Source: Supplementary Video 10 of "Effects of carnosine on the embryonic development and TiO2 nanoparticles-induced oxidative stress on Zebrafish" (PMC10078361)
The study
The authors keep zebrafish (Danio rerio) in water containing the dipeptide carnosine (0.1, 1, 10 or 20 mM) from the first hours after fertilisation, one embryo per well of a 24-well plate (2 mL per well, 26 °C, solution renewed every 24 h), and follow them to 96 hours post fertilisation (hpf) in an acute fish embryo toxicity test. Other parts of the study use titanium dioxide nanoparticles.

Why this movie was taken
It belongs to a set of ten, showing untreated controls and each carnosine dose at 48 and 72 hpf. This one is the highest dose, 20 mM, at 72 hpf. It is a single colour view with no fluorescent marker; dark and yellow areas are the animal's own colour. The paper describes a binocular microscope with a camera for observation, but does not say how the videos were made. Genotype, frame interval, playback speed and scale are not given. The "clideo.com" text is a video-editor watermark.

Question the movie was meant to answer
What do the body form and visible activity of a zebrafish look like at 72 hpf in 20 mM carnosine?

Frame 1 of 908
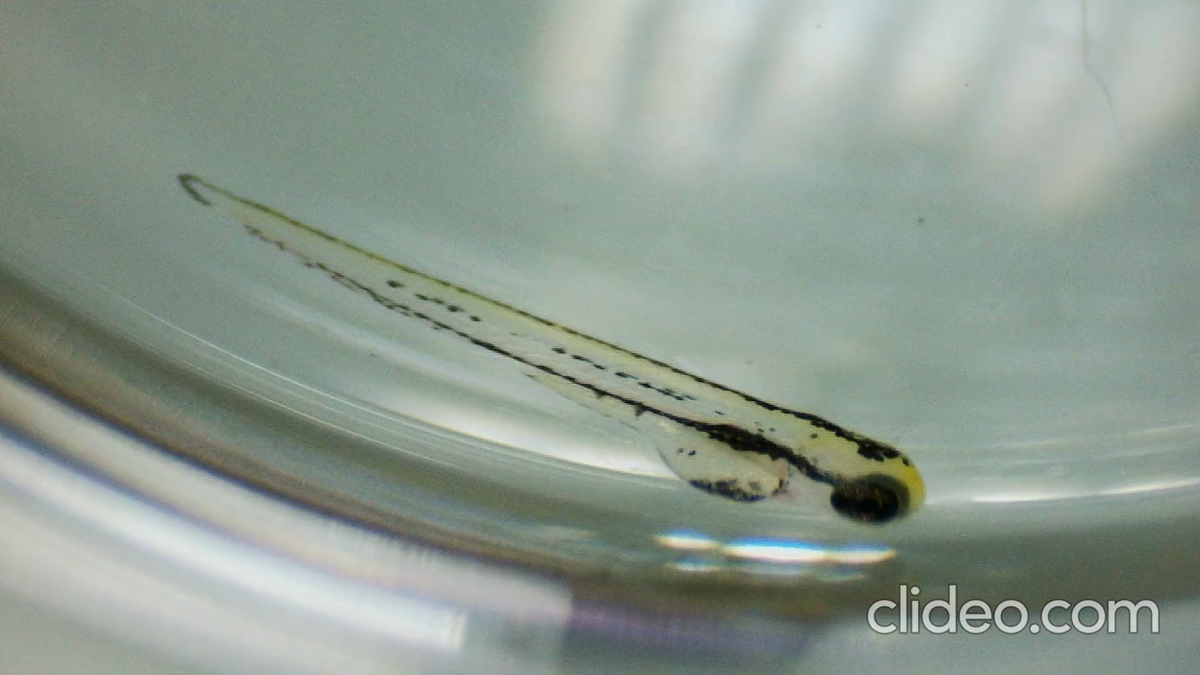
A zebrafish about three days old is resting in its well, out of its chorion, with the body plan of a hatched larva. Somites have become segmented trunk muscle around a stiff notochord; spinal circuits and hindbrain neurons drive this muscle in brief swimming bouts or touch-evoked escapes. Yolk still fuels growth, while the heart, just in front of it, pumps blood through a closed circulation.

Carnosine (β-alanyl-histidine) is known from other work as a pH buffer, metal chelator and antioxidant. Here the highest dose, 20 mM, tests whether prolonged exposure disturbs development or activity, through toxicity or perhaps simply solute load.

So far the larva looks well formed. Its axis is straight, and melanophores have assembled into dorsal, lateral, ventral and yolk stripes, with xanthophore pigment over the head, so neural crest cells have migrated and differentiated. The retinal pigment epithelium has darkened the eye. The remaining yolk tapers into its extension beneath the trunk, and a faint blood tint lies at its front edge, near the heart. I see no gross swelling around heart or yolk, though mild oedema could escape this resolution. One still cannot establish heartbeat, blood flow or responsiveness; the quiet posture could be normal rest.

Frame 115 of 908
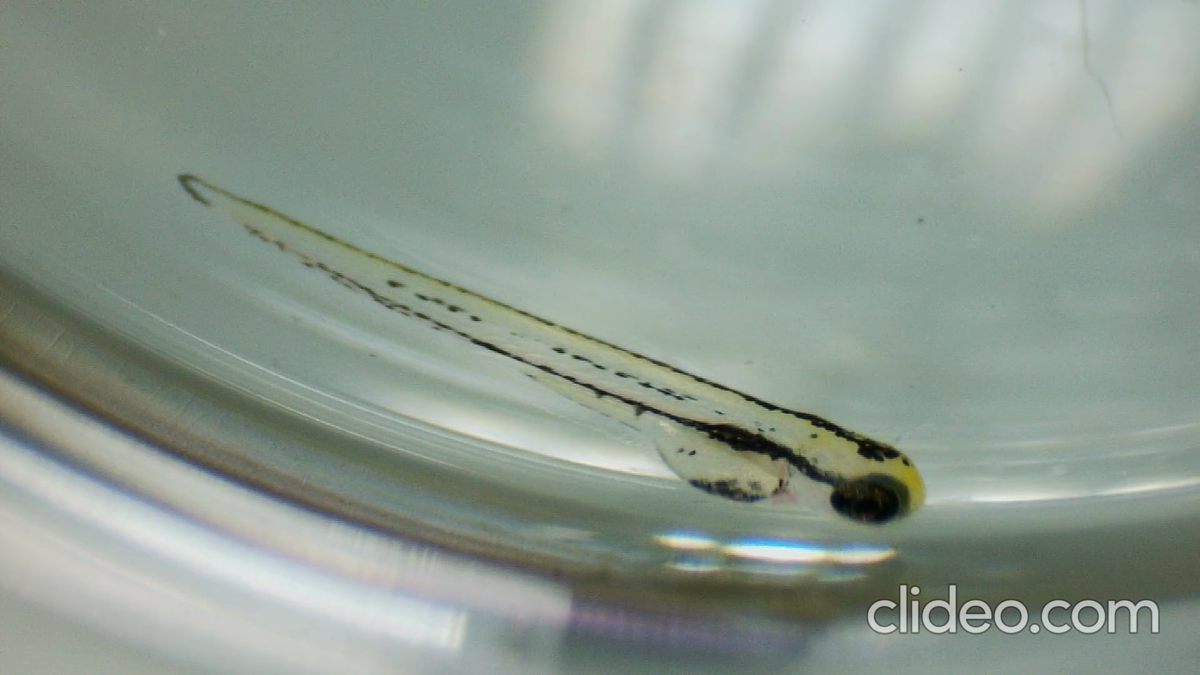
The heart is beating with a steady rhythm while the larva lies completely still. Just ahead of the yolk, the blood tint strengthens and fades once every 5–6 frames, about 20 beats so far, while nearby yolk and water show no such rhythm. Haemoglobin in red cells gives the tint, so each cycle is a chamber filling and emptying.

Two adjoining spots pulse almost out of step: one against the lower front edge of the yolk, the other slightly further forward. That is what an atrium and a ventricle do when they contract in turn, as venous blood crossing the yolk enters the atrium and is pushed on into the ventricle. Their positions suggest atrium against the yolk and ventricle ahead, though this is a guess. Beats per minute cannot be given without a frame interval.

The trunk muscle makes no bend or swimming bout, and the eye moves by less than a twentieth of one percent of body length. Larvae at this age, in other work, often lie still between bouts, so stillness alone does not indicate carnosine toxicity.

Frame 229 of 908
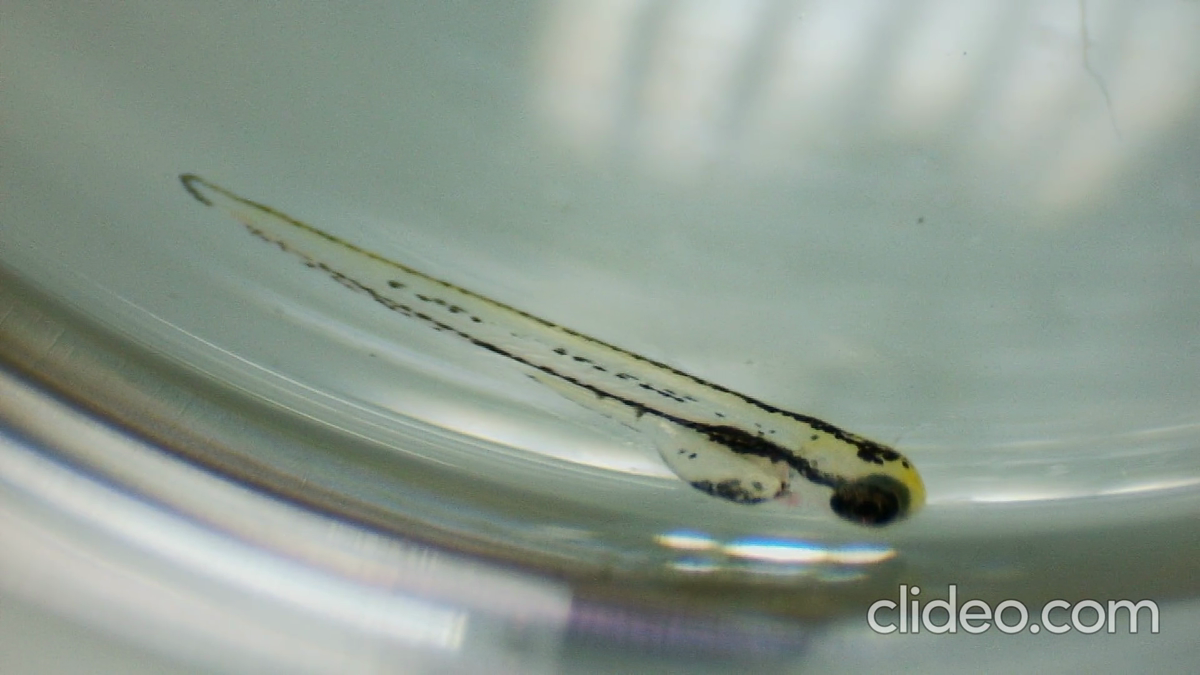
The heart keeps the same rhythm, one beat about every 5–6 frames, and at the very end the larva breaks its long stillness. The two pulsing spots ahead of the yolk go on alternating, so blood is still passing from chamber to chamber, and the rate shows no sign of slowing or skipping in 20 mM carnosine over some 20 further beats.

For nearly all of this interval the trunk, head and tail stay where they were. From about frame 227 the head begins to dip toward the belly side, by about 0.2% of body length at frame 229, while the tail slips forward by a similar amount. The well around it does not move. So sharp a start after more than two hundred motionless frames suggests the beginning of a small motor act rather than drift, but at this point no fin stroke or trunk bend can be seen, and a brief disturbance of the water remains possible.

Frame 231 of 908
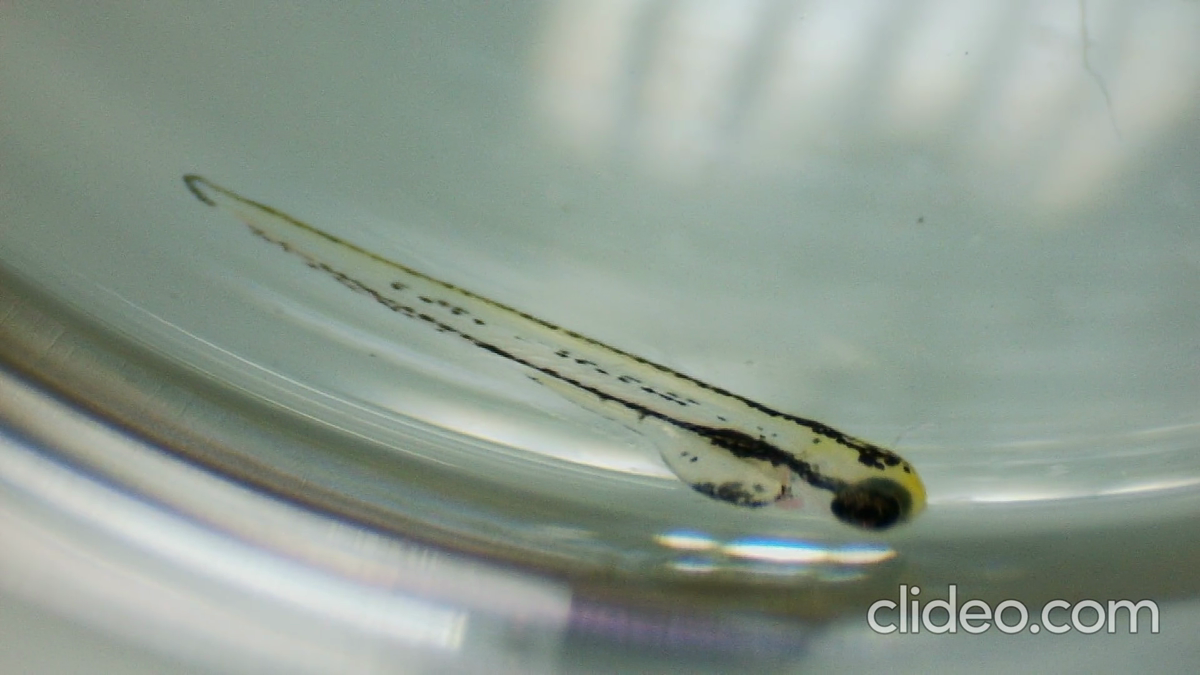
The larva is in the middle of a quick, small movement. Within two frames its head dips a further 0.4% of body length toward the belly, the whole body advances about 0.3%, and the tail tip rises slightly toward the back, so the animal pivots by about a third of a degree while the well stays fixed. The trunk stays almost straight, with no C-shaped escape bend or travelling tail wave.

The abrupt onset fits a weak muscle act, such as a pectoral fin stroke or a slight contraction of the front trunk. Neither is resolved, so neural drive is probable rather than shown, and a small jet of water could do the same.

The blood tint ahead of the yolk also changes. Two frames cover only a third or so of a heartbeat, so part of a filling phase would be expected, but the head movement shifts and tilts the same region and this one step cannot separate the two.

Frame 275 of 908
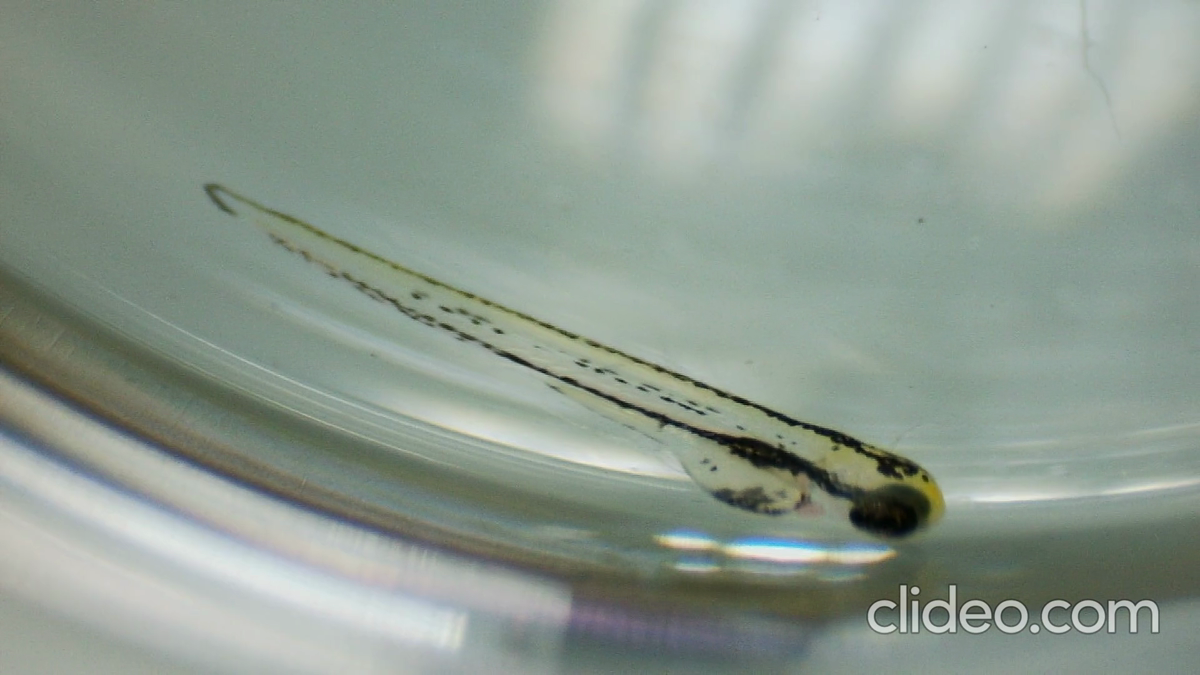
The larva moves in short bursts separated by rests. The dip that began just before finishes by about frame 235; after a pause the larva makes a second, weaker advance between about frames 247 and 257, rests again, and starts a third and stronger one at about frame 269, still under way here. Together the bursts carry it about 2.5–3% of its body length head-first. After the first two the head drifts slowly back part of the way it had dipped.

A steady current or sinking would give smooth movement, not quick steps lasting one to two heartbeats with near-stillness between. At this size viscous drag stops a larva almost as soon as thrust ends, so each step probably marks one weak push, perhaps by the pectoral fins or by tail and trunk movements too shallow to see. Outside disturbance is less likely, as the well and the reflections on the water hold still.

The yolk and head pigment shift as the body rolls slightly with each burst. The blood tint ahead of the yolk keeps its rhythm, so the heart beats through the movement.

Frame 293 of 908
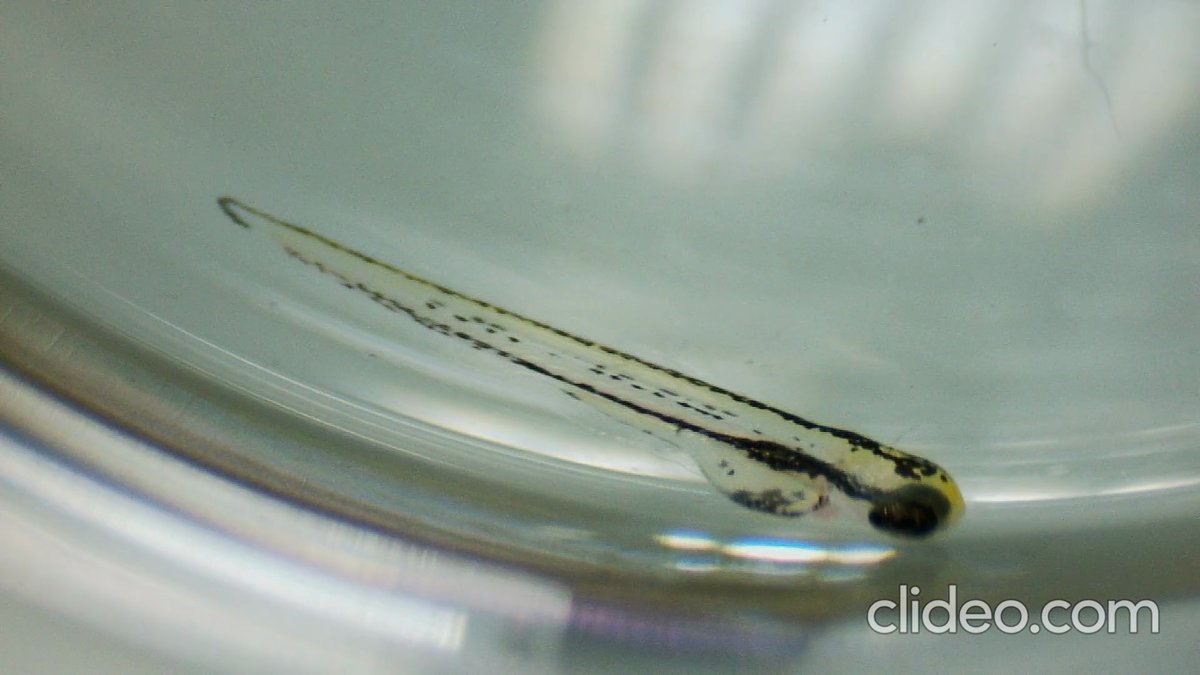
The larva makes two strong pushes in close succession. The third burst of the series ends by about frame 279, the body stops for three or four frames, and a fourth runs from about frame 285, almost spent at the end. Between them they add a little over 2% of body length and turn the body by about one degree, the tail settling toward the belly side while the head swings toward the back side.

The stop between them argues against carriage by a steady current: the body halts, then starts again. Closely spaced, weak, forward pushes are what fin strokes or shallow tail beats would produce, and the change of heading suggests that thrust is not quite even. The trunk stays nearly straight and the lateral melanophore row keeps its spacing, so this is not an ordinary swimming bout, and the effector is not resolved.

The blood tint at the yolk's front edge keeps pulsing at the resting pace, so circulation persists in 20 mM carnosine. Changes in its outline partly follow the body's roll during each push.

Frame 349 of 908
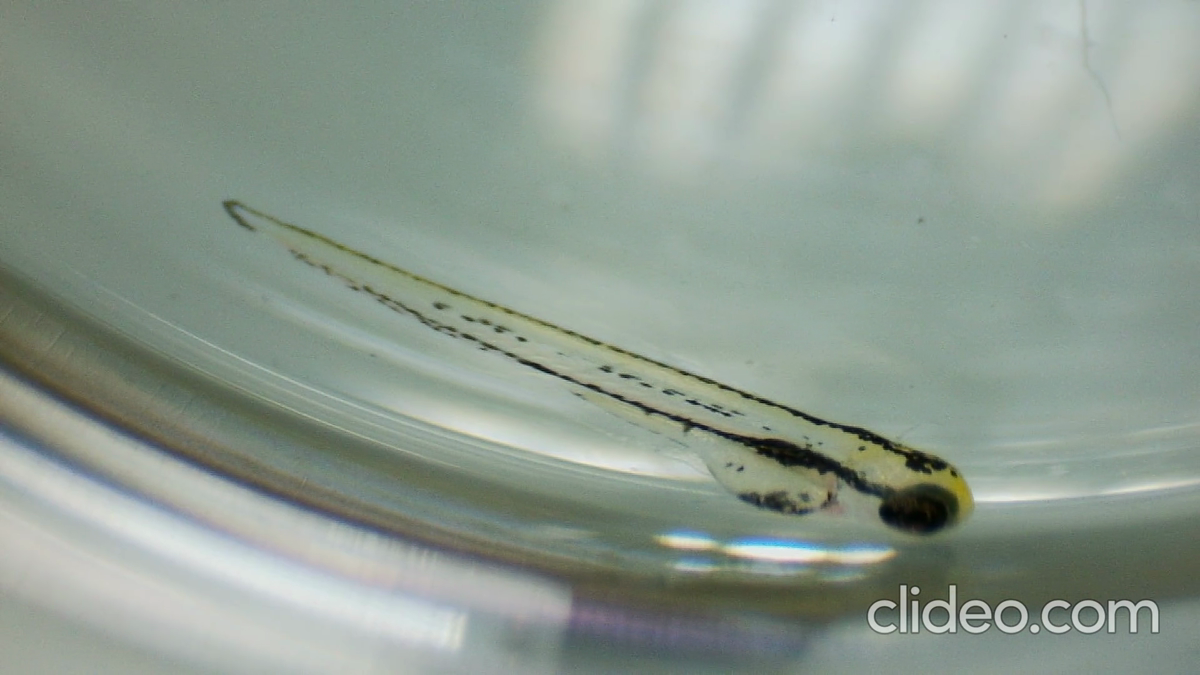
The larva rests, makes one more weak push, and then slowly swings back. After the fourth burst it lies still until about frame 315, advances about 0.7% of its body length by frame 325, and then stops going forward. This single push accounts for nearly all of the interval's travel.

Afterwards the head eases gradually toward the back side over some twenty frames or more while the tail tip stays put. The contrast is informative: the push is over in about two heartbeats, and the return is slow and fades. A quick active stroke followed by passive recoil, as the body settles back against the water or a support, would give this pattern. The yolk melanophores look lower and narrower during the tilt, as expected if the body also rolls.

The heart keeps beating about every 5–6 frames. The pushes are weak and unprovoked, so they suggest some motor activity in 20 mM carnosine but do not measure motor competence.

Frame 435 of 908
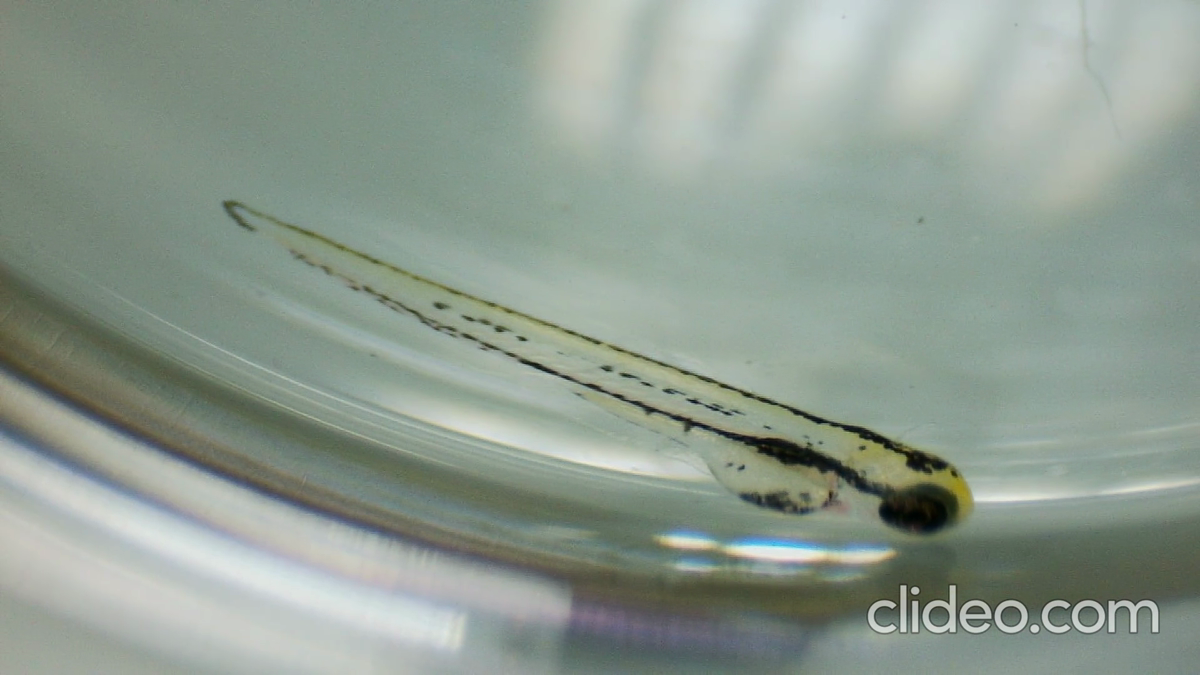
The larva lies at rest while its heart keeps a steady beat, about 15 cycles in this interval at the same pace as before. With the body this still, movement cannot produce the pulsing: the blood tint ahead of the yolk rises and falls in one spot against the yolk and, out of step, in another just in front of it, as red cells pass between the two chambers.

Snout, eye, yolk and tail tip hold their places against the well; only the last trace of the slow swing toward the back side remains, and it has died away by the end. The trunk muscle makes no bend or tail flick. The bout of small pushes has therefore given way to rest, a normal alternation in larvae of this age in other work. In the last frames the head begins to dip slightly again.

The dark point at the yolk's front edge stays fixed through the beats and is probably a melanophore. Without a stimulus or control, this rest says nothing about whether 20 mM carnosine reduces activity.

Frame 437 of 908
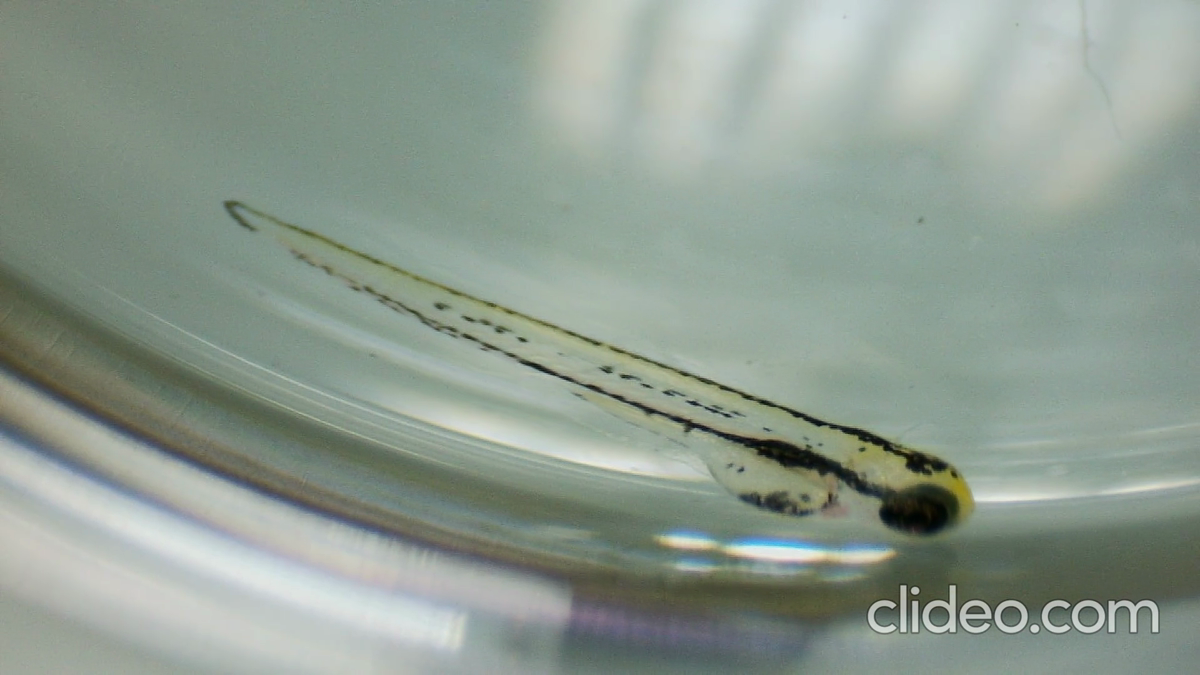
The larva starts another small push. Between these two frames the head dips about 0.1% of body length toward the belly and the whole body moves forward by about the same amount, with no trunk bend and no movement of the well. This is the early part of a movement, coming abruptly after nearly a hundred frames of rest, and it resembles the earlier bursts in having a quick head dip with forward travel. A weak fin stroke or slight trunk contraction is the likely cause, though neither is resolved.

The blood patch just below and ahead of the yolk is thin at first and fuller by the end. Each heartbeat lasts only about 5–6 frames, so a chamber can fill this fast, and the change is larger than so slight a body movement would make. Blood entering as the chamber wall relaxes is therefore the best reading, and the heart shows no pause as the body moves.

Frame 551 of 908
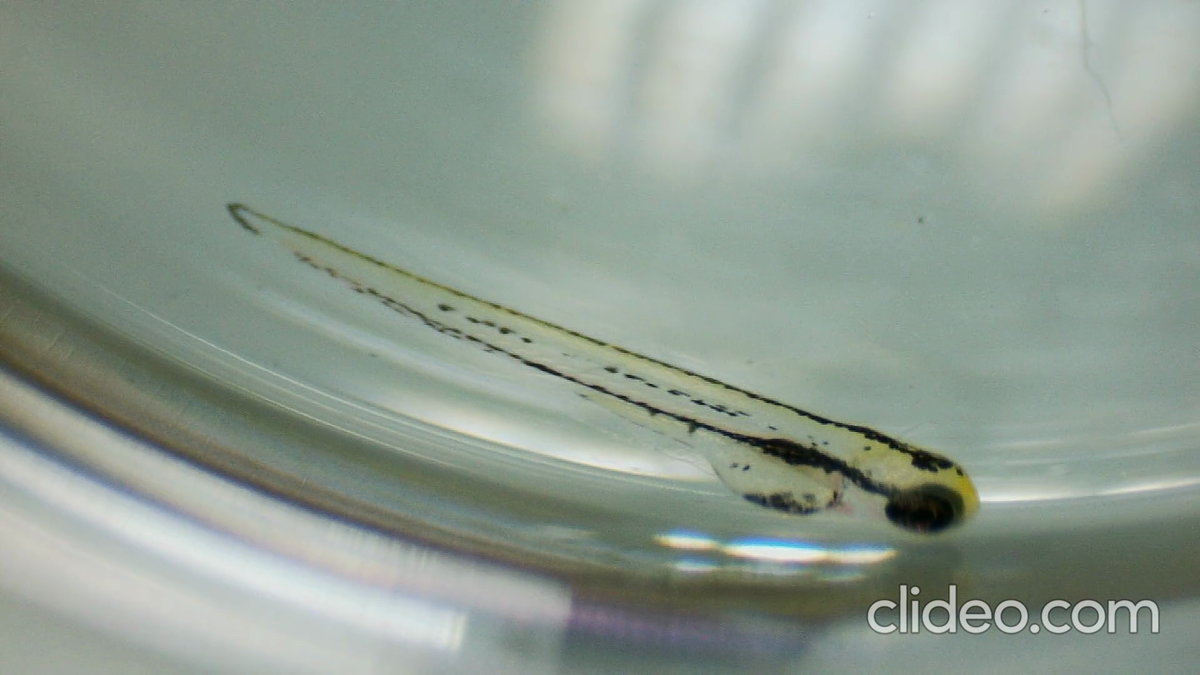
The larva finishes its push within the first ten frames or so, then lies still while the heart completes about 20 more beats. Head, yolk and tail tip move head-first by about half a percent of body length by frame 445 and go no further. The head, which had dipped toward the belly, then swings slowly back toward the back side, fast at first and ever more gently, while the tail tip stays in place.

The quick push and long, fading return repeat the pattern of the earlier movements. The return is probably passive: no muscle needs to act for a tilted body to settle back. The trunk muscle shows no bend, and the larva takes no second step during the remaining hundred frames.

The blood tint ahead of the yolk keeps pulsing at the same pace in this motionless body. The strand above the fixed dark spot stays more constant, as blood in a vein feeding the heart might; the common cardinal vein is a plausible guess. Circulation thus continues in 20 mM carnosine.

